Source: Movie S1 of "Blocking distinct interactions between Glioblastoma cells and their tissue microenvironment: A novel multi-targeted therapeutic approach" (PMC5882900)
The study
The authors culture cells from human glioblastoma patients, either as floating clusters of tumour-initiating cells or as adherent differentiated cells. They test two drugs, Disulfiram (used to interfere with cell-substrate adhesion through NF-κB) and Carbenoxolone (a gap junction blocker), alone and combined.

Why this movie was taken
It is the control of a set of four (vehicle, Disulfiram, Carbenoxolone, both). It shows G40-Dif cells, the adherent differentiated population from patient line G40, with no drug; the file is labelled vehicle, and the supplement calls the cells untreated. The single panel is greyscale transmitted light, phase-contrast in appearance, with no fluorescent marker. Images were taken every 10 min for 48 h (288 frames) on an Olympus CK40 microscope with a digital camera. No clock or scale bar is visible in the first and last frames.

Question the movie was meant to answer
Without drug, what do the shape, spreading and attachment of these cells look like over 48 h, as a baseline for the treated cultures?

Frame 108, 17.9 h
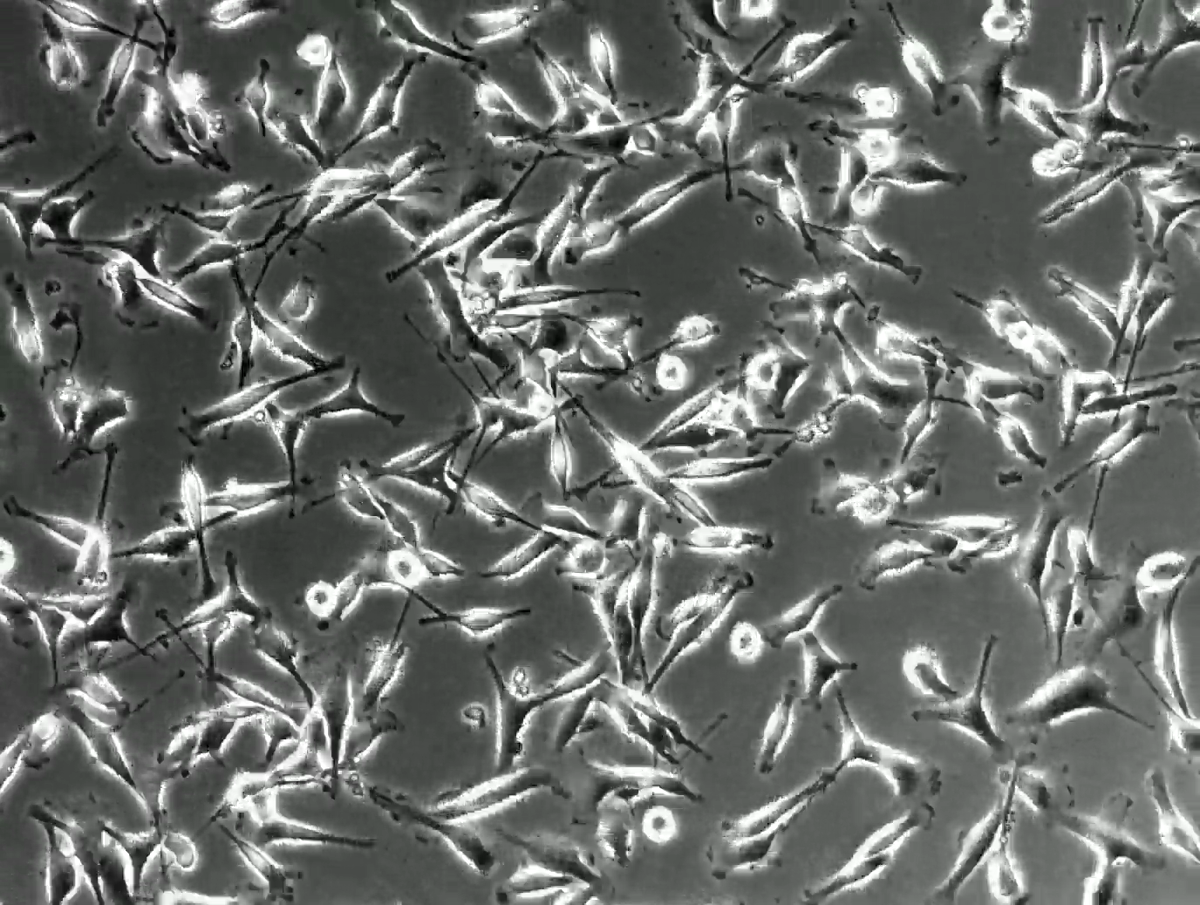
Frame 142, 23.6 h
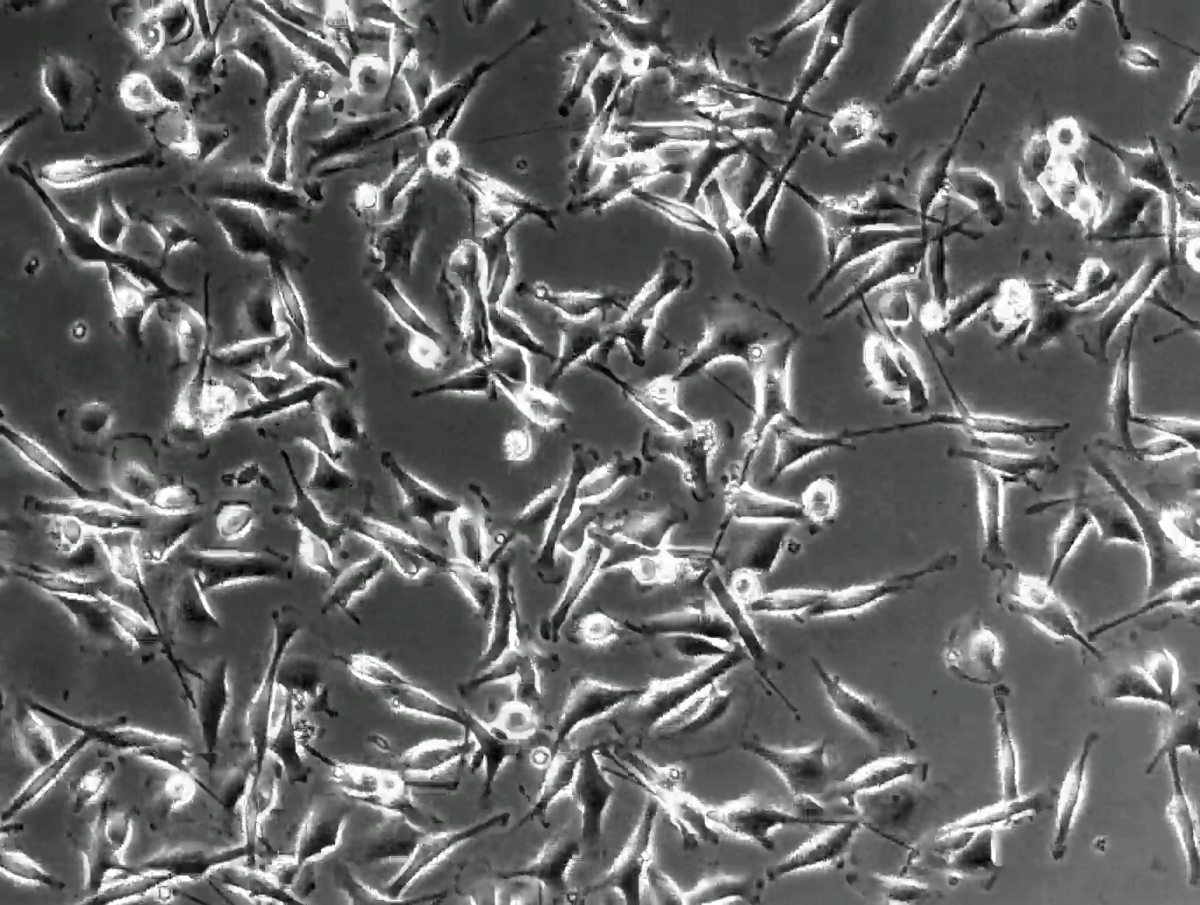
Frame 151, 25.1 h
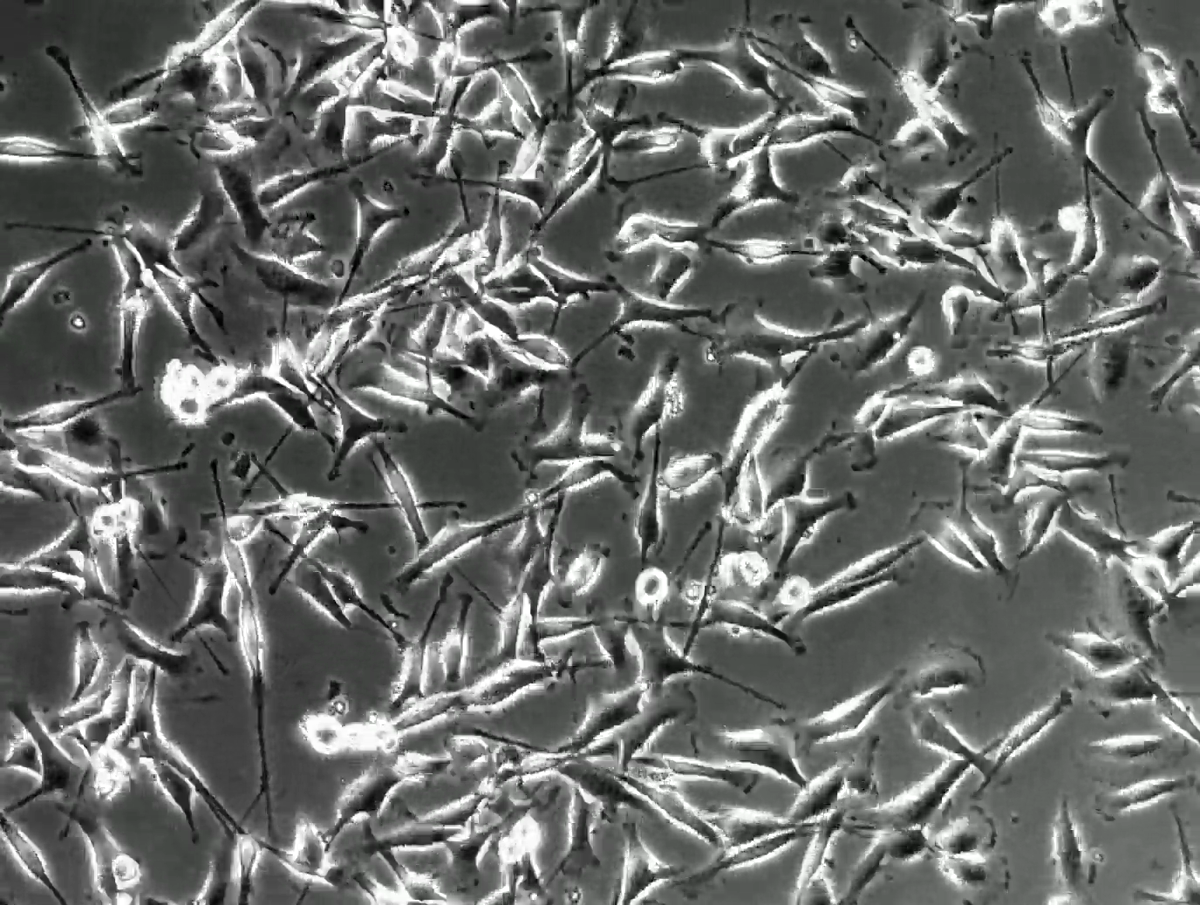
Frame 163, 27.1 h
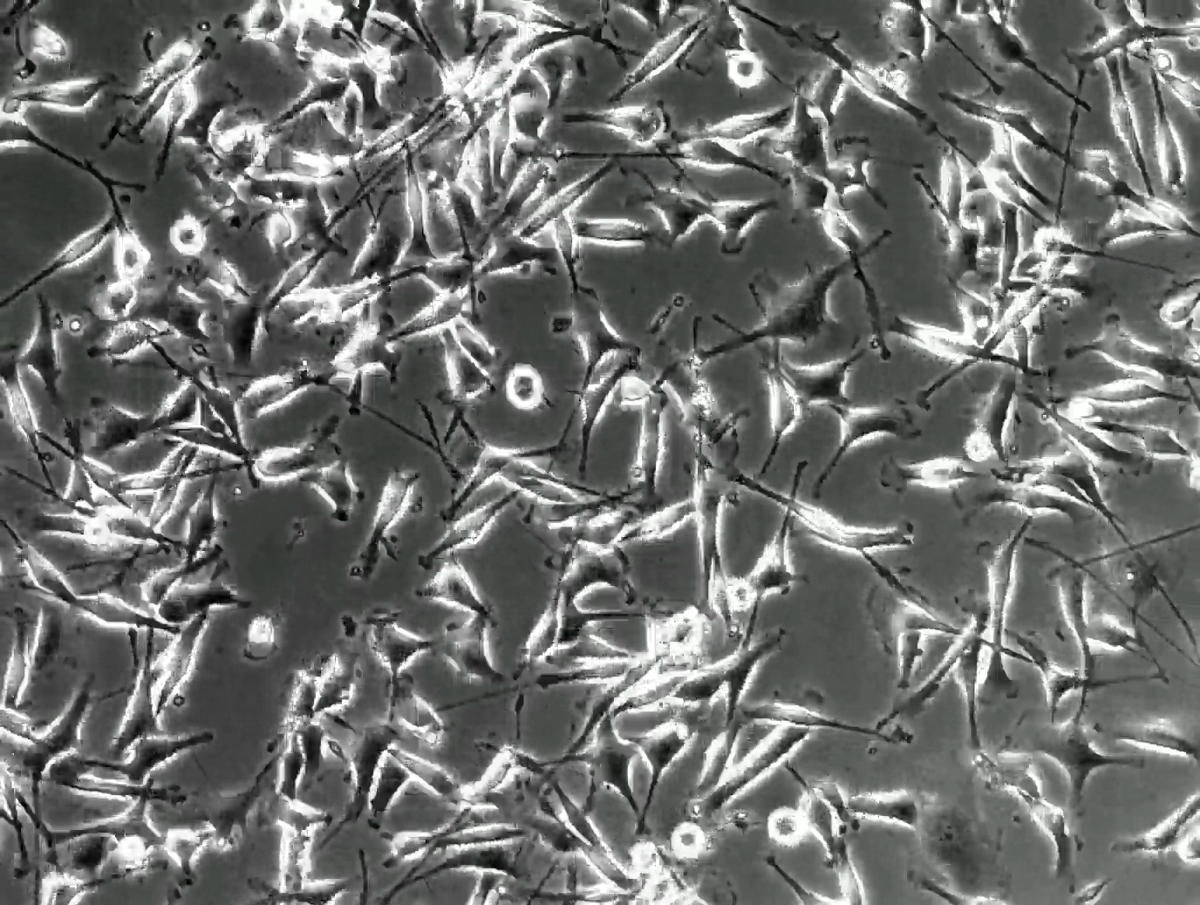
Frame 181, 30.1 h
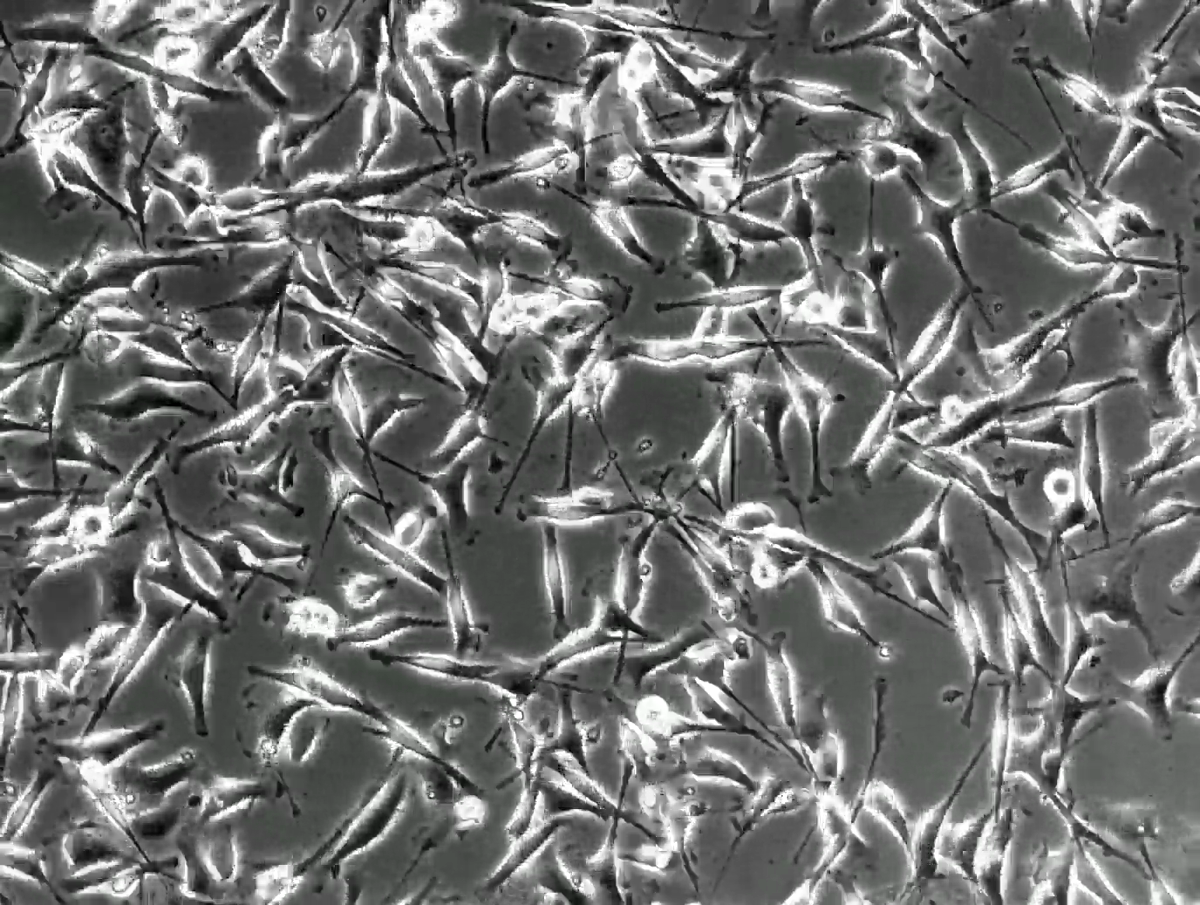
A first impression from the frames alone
A granular, beaded body stays with the cells for up to about 20 h while its neighbours change. Seen: a cluster of small refractile grains, unlike the smooth round cells, lies on or against cells in this area at 17.7, 19.1, 20.4, 21.9, 23.2-25.9, 27.1-28.8, 30.1, 34.0 and probably 35.6-38.3 h. It wanders slowly within a small area while the cell layout around it changes from hour to hour. At 17.7 h there are two such bodies, so identity across gaps is inferred. Known: apoptotic cells break into clustered fragments, and non-professional phagocytes, including tumour cells, can engulf them. Inference: it may be a corpse carried, passed on or engulfed by tumour cells; one slow, vacuole-rich or dying cell is the alternative. The notes do not describe it.

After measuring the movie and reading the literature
Grainy clumps held between moving tumour cells
In one untreated glioblastoma culture, two small clumps of bright grains stay attached to moving tumour cells for hours and are touched by more than one cell; they look like leftovers of dead cells being dragged about, but death, swallowing and a clean hand-over from one cell to another were not shown.

Two things are untested and come first: no marker shows that the grains are dead, and phase contrast cannot show whether they are inside or on a cell. No tool calls remain for further tests.

Untreated glioblastoma cells in this movie crawl, divide and crowd the dish over two days. The first reader noticed a beaded body that stays with them for about 20 hours. Frame by frame, the beads are real and move, but there are two bodies.

The first appears at the edge of a broad cell at about frames 92-96. It stands just off that cell at frames 98-101, is drawn onto a thin process, and is met by a second cell at 107-108. It hangs between cells until about frame 135. The second is first a granular cap on a moving cell. It lies beside several elongated cells, stands as a rosette reached by several processes at frames 195-206, and breaks up at about 210-216. That is 18 hours from frame 107 only if three crowded gaps are bridged. What the reader saw after about 36 hours is scattered grains.

Both bodies (2 of 2) are touched by more than one cell. In 1 of 2 the grains stay with other cells when a carrier leaves, while breaking up. A clean hand-over of an intact body was shown in 0 of 2. The automatic grain count picks out the second body in 13 of 23 frames and fails in 10, once with no grains at all, so the track rests on eye.

The best reading is debris, probably from a dead cell, sticking to living cells and dragged by them. Against it: at frames 137-142 the second body looks like part of a living cell with its own lamella; at 196-209 its steady offset from a flat cell's centre would suit an internal body; and no death was seen to produce either. One comparable cluster is carried for about six hours in the Carbenoxolone movie, 1 of 3 other movies.

The source paper's passages, Figure 4 and the supplement text read do not mention these bodies. Five figures stayed unopened. Uptake of dead cells by cancer cells is long known (PMC6695441). What remains new is a long unlabelled record of remnants held between moving glioblastoma cells, a modest addition. A death marker, an acid-sensitive corpse dye and a membrane label would decide between carried, swallowed and living.

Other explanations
1. A living, vesicle-rich or sick cell (0.25). For: B with its own lamella at 137-142, cap and cell moving together. Against: isolated rosette at 198-206, then scattered grains; A separate from its cell at 98-101.
2. Full engulfment (about 0.15, a sub-case of the debris explanation). For: fixed offset from the flat cell's dark centre at 196-209. Against: grains leave that cell at 210-216. Untested: phase contrast cannot tell inside from on top.
3. Several unrelated clusters taken for one body (0.2). For: A and B coexist and overlap at about 128-136; three gaps in B; grain count fails in 10 of 23 frames. Against: long visible runs at 137-168 and 195-216.
4. Grains fixed to the dish: rejected, both bodies move.
5. Compression artefact: rejected as the cause, since grouped grains persist over consecutive frames and move with cells, but fine texture is exaggerated by compression.

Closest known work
PMC6695441 (opened, passages only) is the nearest paper opened: non-professional phagocytosis in 21 normal tissue cell lines, stating that cancer-cell uptake has been described for decades and that live cells engulf necrotic cancer cells. Same: non-macrophage cells handling dead cells. Differs: stained uptake assays. Left as new: only the long unlabelled record of grains held between moving glioblastoma cells, with uptake unproven.
Read as search openings only, not opened: PMC3312890, astrocytes collect and engulf whole dead cells in culture, probably the closest in behaviour; PMC10563152, label-free detection of apoptotic bodies; PMC7864402, homotypic uptake of dead cells; PMC12229499, dead-cell clearance by macrophages in glioblastoma.
Six searches found no paper on this behaviour in glioblastoma cells, which is too few to claim absence.

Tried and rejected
Repeated frames: none. First grain map too strict to find visible cases, so its negatives do not count. Second run gave no output. Third grain count: 13 of 23 for, 10 of 23 against, and it marks many other sites as the culture fills (sites with at least 5 grains: 6 at frame 20, 73 at frame 276), so it cannot count bodies or compare movies. Rejected: grains fixed to the dish; one continuous body to frame 230. Withdrawn from my first version: the wording that bodies are handed from cell to cell.

